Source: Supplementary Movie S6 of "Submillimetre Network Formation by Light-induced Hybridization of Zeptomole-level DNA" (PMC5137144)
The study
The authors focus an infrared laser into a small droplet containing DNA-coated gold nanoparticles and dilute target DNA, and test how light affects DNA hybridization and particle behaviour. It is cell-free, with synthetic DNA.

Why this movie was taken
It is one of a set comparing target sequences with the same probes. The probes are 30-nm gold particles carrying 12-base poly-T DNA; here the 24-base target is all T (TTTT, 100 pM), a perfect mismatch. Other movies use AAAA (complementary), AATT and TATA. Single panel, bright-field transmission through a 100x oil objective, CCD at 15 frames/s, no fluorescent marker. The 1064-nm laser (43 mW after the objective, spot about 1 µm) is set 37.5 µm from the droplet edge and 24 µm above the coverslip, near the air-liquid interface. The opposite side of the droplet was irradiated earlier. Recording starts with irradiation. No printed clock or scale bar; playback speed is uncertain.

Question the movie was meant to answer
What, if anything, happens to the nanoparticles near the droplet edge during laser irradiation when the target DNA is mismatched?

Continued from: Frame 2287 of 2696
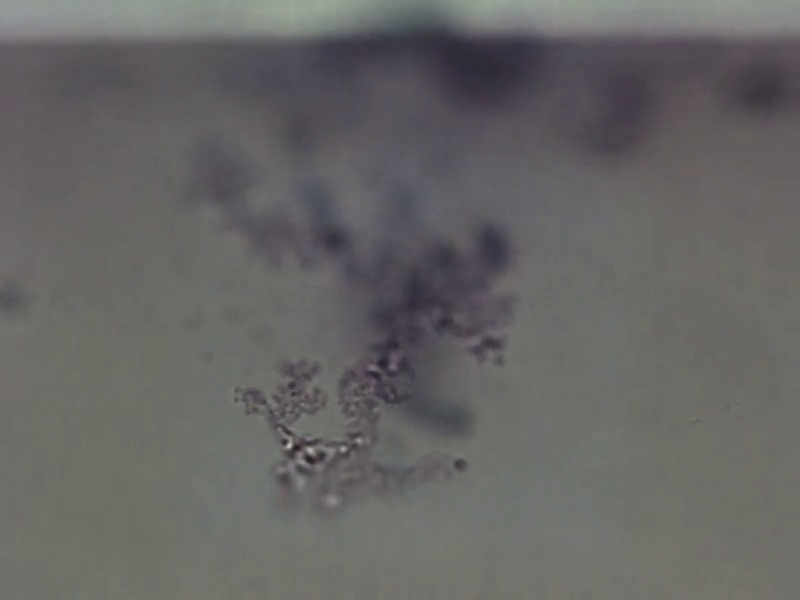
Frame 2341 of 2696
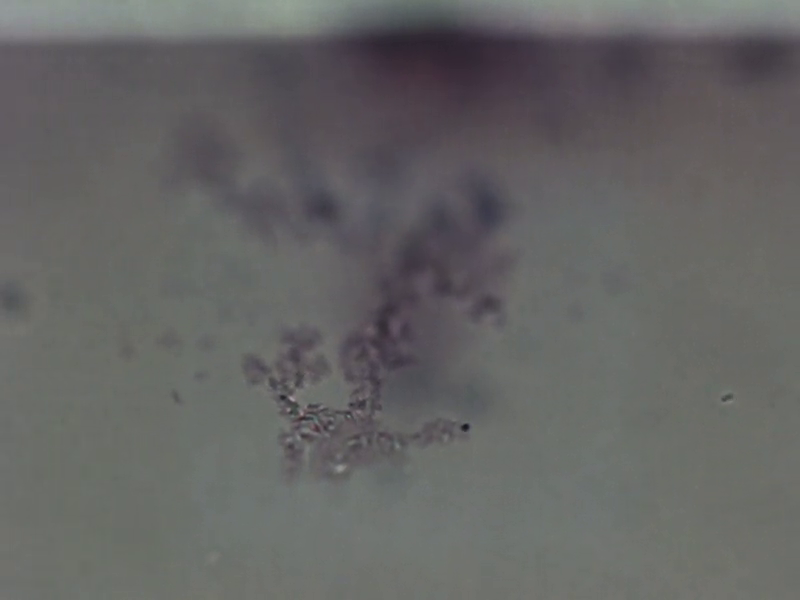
The branched gold network and the clumps ahead of it now creep toward the rim together, roughly ten times slower than the network arrived and still slowing. Over about 3.6 s at camera rate, points along it advance 4-6 µm, their spacing is nearly kept, and the connecting arm does not break, so much of what I called the pile may belong to it. Shared flow could also explain the matched motion. Small free specks to either side creep at about 1 µm/s too, so the motion is probably residual flow after the strong heating has ended, with evaporation perhaps contributing.

The network's front keeps blurring while its rear sharpens, as if it follows a sloping path. The inward lobe thins to haze within about a second.

At the rim, a broad haze with the separated-particle tint returns where blurred bodies had joined the band. Gold that flow had pressed there probably loosens or spreads again once the drive is gone, though defocus could contribute. Clumped gold that disperses is not held by lasting bonds, whereas the contacts inside the network last without a complementary target.

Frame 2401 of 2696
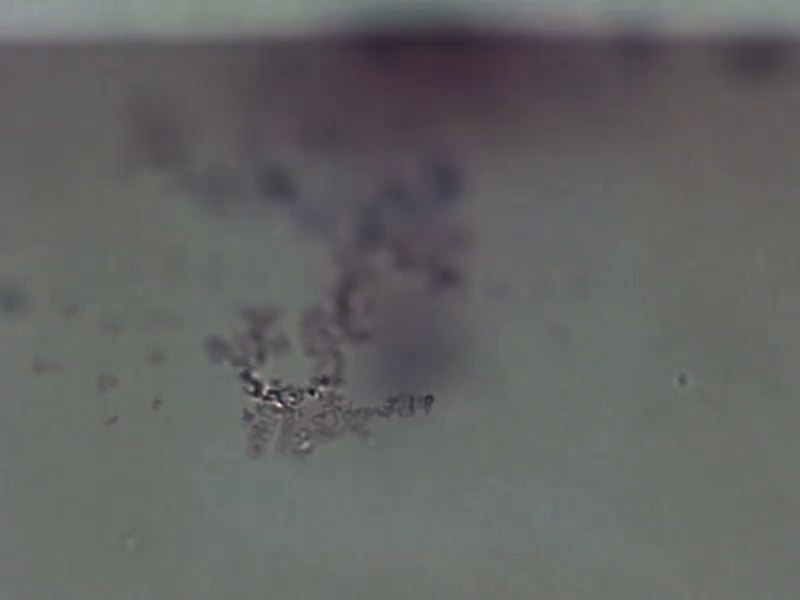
The branched gold network now drifts as one body, sideways along the rim as well as toward it, and keeps its shape. Over 4 s at camera rate its arm, tip and edgeward clumps all shift about 5-6 µm sideways and 3-4 µm edgeward, the sideways part fastest in the last second. This strengthens the case that much of the former pile belongs to it.

Free specks on both flanks and inward share the sideways drift, but at different speeds, while the rim smudge stays put, so a flow along the edge is likelier than stage motion. Specks on the downstream flank also move away from the rim as the network approaches it, so a weak circulation probably outlasts the strong heating, perhaps sustained by evaporation.

The remnant of the inward lobe becomes a rounder, neutral, blurred patch between the trunk and side arm, close to the laser's focal site. It is probably clumped gold at another depth. The tinted rim haze broadens, so separated gold probably spreads there. The network's lasting contacts, with an all-T target, still point to nonspecific sticking.

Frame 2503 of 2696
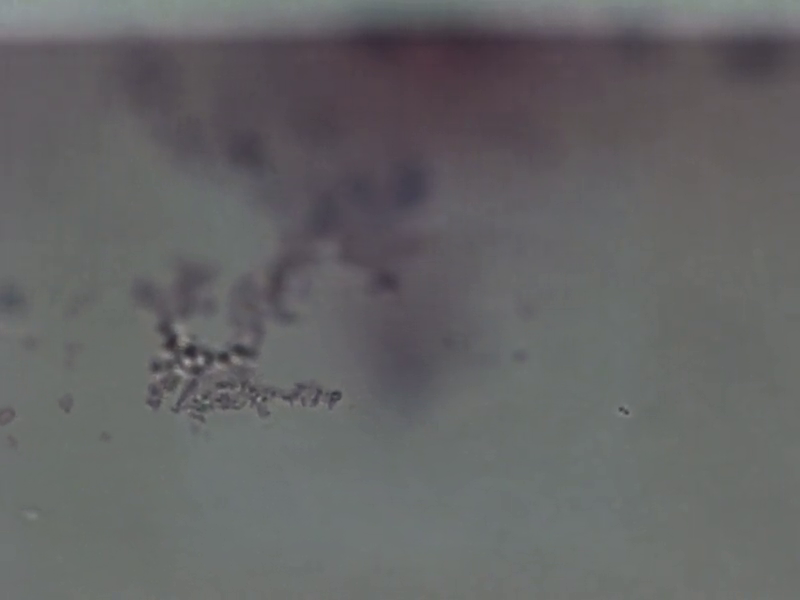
The branched gold network now swings as well as drifts, with its rim-side end acting as an approximate pivot. Over about 7 s at camera rate, its inward side arm sweeps steadily along the edge, its trailing flank moves toward the rim, and the blurred bodies near the edge band shift least. Together these motions fit a rotation of roughly 10-15° with little distortion, stronger evidence than shared drift that most of those bodies belong to one connected aggregate. Its rim end may be caught in the accumulated gold there, or flow may simply be slower near the edge.

The dark, blurred patch beside the trunk does not swing along. It stays in place near the focal site, nearly unchanged in darkness, as the arm clears it, so it is probably separate gold lodged at another depth. Flanking specks move inward while a bright interior speck moves edgeward, supporting a slow, continuing circulation.

Contacts that transmit rotation must be strong, yet the all-T target offers no Watson-Crick bridge, so nonspecific sticking remains likeliest.

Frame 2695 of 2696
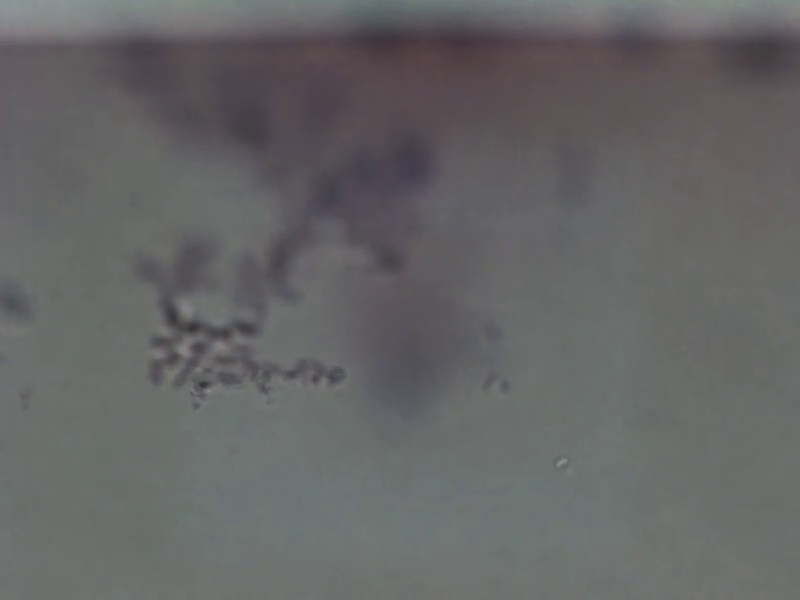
The gold network ends the movie held together near the rim, its sideways swing first finishing and then reversing. For about 3 s at camera rate its inward arm keeps moving the same way along the edge, by about 3.5 µm, then it pauses and returns by about 4.5 µm, while the rim-side bodies shift less. It gains only about 3 µm edgeward, mostly in the first second, so it is probably tethered in the rim gold, with a weak, changing sideways flow pushing its free end.

The blurred patch beside it again stays put with constant darkness, as gold lodged at another depth would. Paired specks on its far flank move inward and sharpen, fitting a slow return flow. The tinted haze at the rim pales at its centre while its flanks keep their tint, so separated gold is probably spreading out.

Gold gathered without a complementary target, and the network stays linked even after the strong flow has ended. Crowding during irradiation and nonspecific sticking explain this best, but this movie cannot separate light's contribution from evaporation or earlier-formed clumps.

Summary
Gold particles coated with poly-T DNA meet an all-T target that cannot bridge them by Watson-Crick pairing, so gathering here must depend on transport and other attractions. Times assume 15 frames/s.

At the start the particles look dispersed. A local response appears at the presumed laser focus by about 0.6 s, and a compact dark body persists edgeward of it by 12 s. Until roughly 115 s such bodies form, leave toward the edge and re-form; some loosen into a tinted cloud (45 s), another travels to the rim intact (88-94 s). At about 117 s the system changes: a disc forms at the focus, bright lobes appear outside the rim and the rim band loses tint. A pile then grows and sheds chain-like pieces toward the rim.

Near 148-150 s a branched network tens of micrometres long drifts in already assembled. At about 151 s the network, rim clumps and free specks all slow within about a second, probably because the laser is switched off. The network then creeps and swings by 10-15°, and is still connected at 180 s.

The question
With the mismatched target, gold still gathers near the focus, but slowly and loosely at first. Frame 1 shows the dispersed start, 697 an early collection loosening, 1981 the pile after the change, 2257 the arriving network and 2695 its persistence.

The companion movies give the comparison. With the AAAA target, the same burst of gathering, with lobes outside the rim, starts at about 2-3 s; with AATT at about 6-8 s, with TATA at about 63 s, and here only at about 117 s. At 30 s dark gold covers about 30 µm² around the focus here but fills the measured region, over 1200 µm², with AAAA. The complementary target thus speeds assembly greatly, while mismatch delays rather than prevents it. There is one movie per sequence, and no unirradiated control. The branched network's growth was not seen; it may come from the earlier irradiation. A later system with other probes also formed light-induced assemblies regardless of match [PMC11877512], so crowding alone need not mean recognition.

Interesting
First, mismatched gold shows a delayed, abrupt change (frames 1723-1771) resembling the earlier bursts in the other movies. Probably enough absorbing gold must collect before heating drives strong flow or a bubble, and matched DNA reaches that point sooner. I am confident of the timing, less of the cause. Varying laser power and measuring local temperature would test a threshold.

Second, the branched network drifts and swings with little distortion (frames 2287-2503) after the driving flow stops, so its contacts bear load without a matching target. They could reflect lost DNA coats, salt screening or heating. Dilution, reheating, added free thiol-DNA and electron microscopy would test reversibility and coat loss.

Third, early bodies leave in two ways: one widens into a cloud with the separated-particle tint (frames 671-697), another stays compact and neutral to the rim (1321-1411). Tint also returns at the rim after the flow stops. Loose crowding and true sticking may therefore coexist, though thickness and focus alter tint. Local extinction spectra with timed laser switching would separate them.

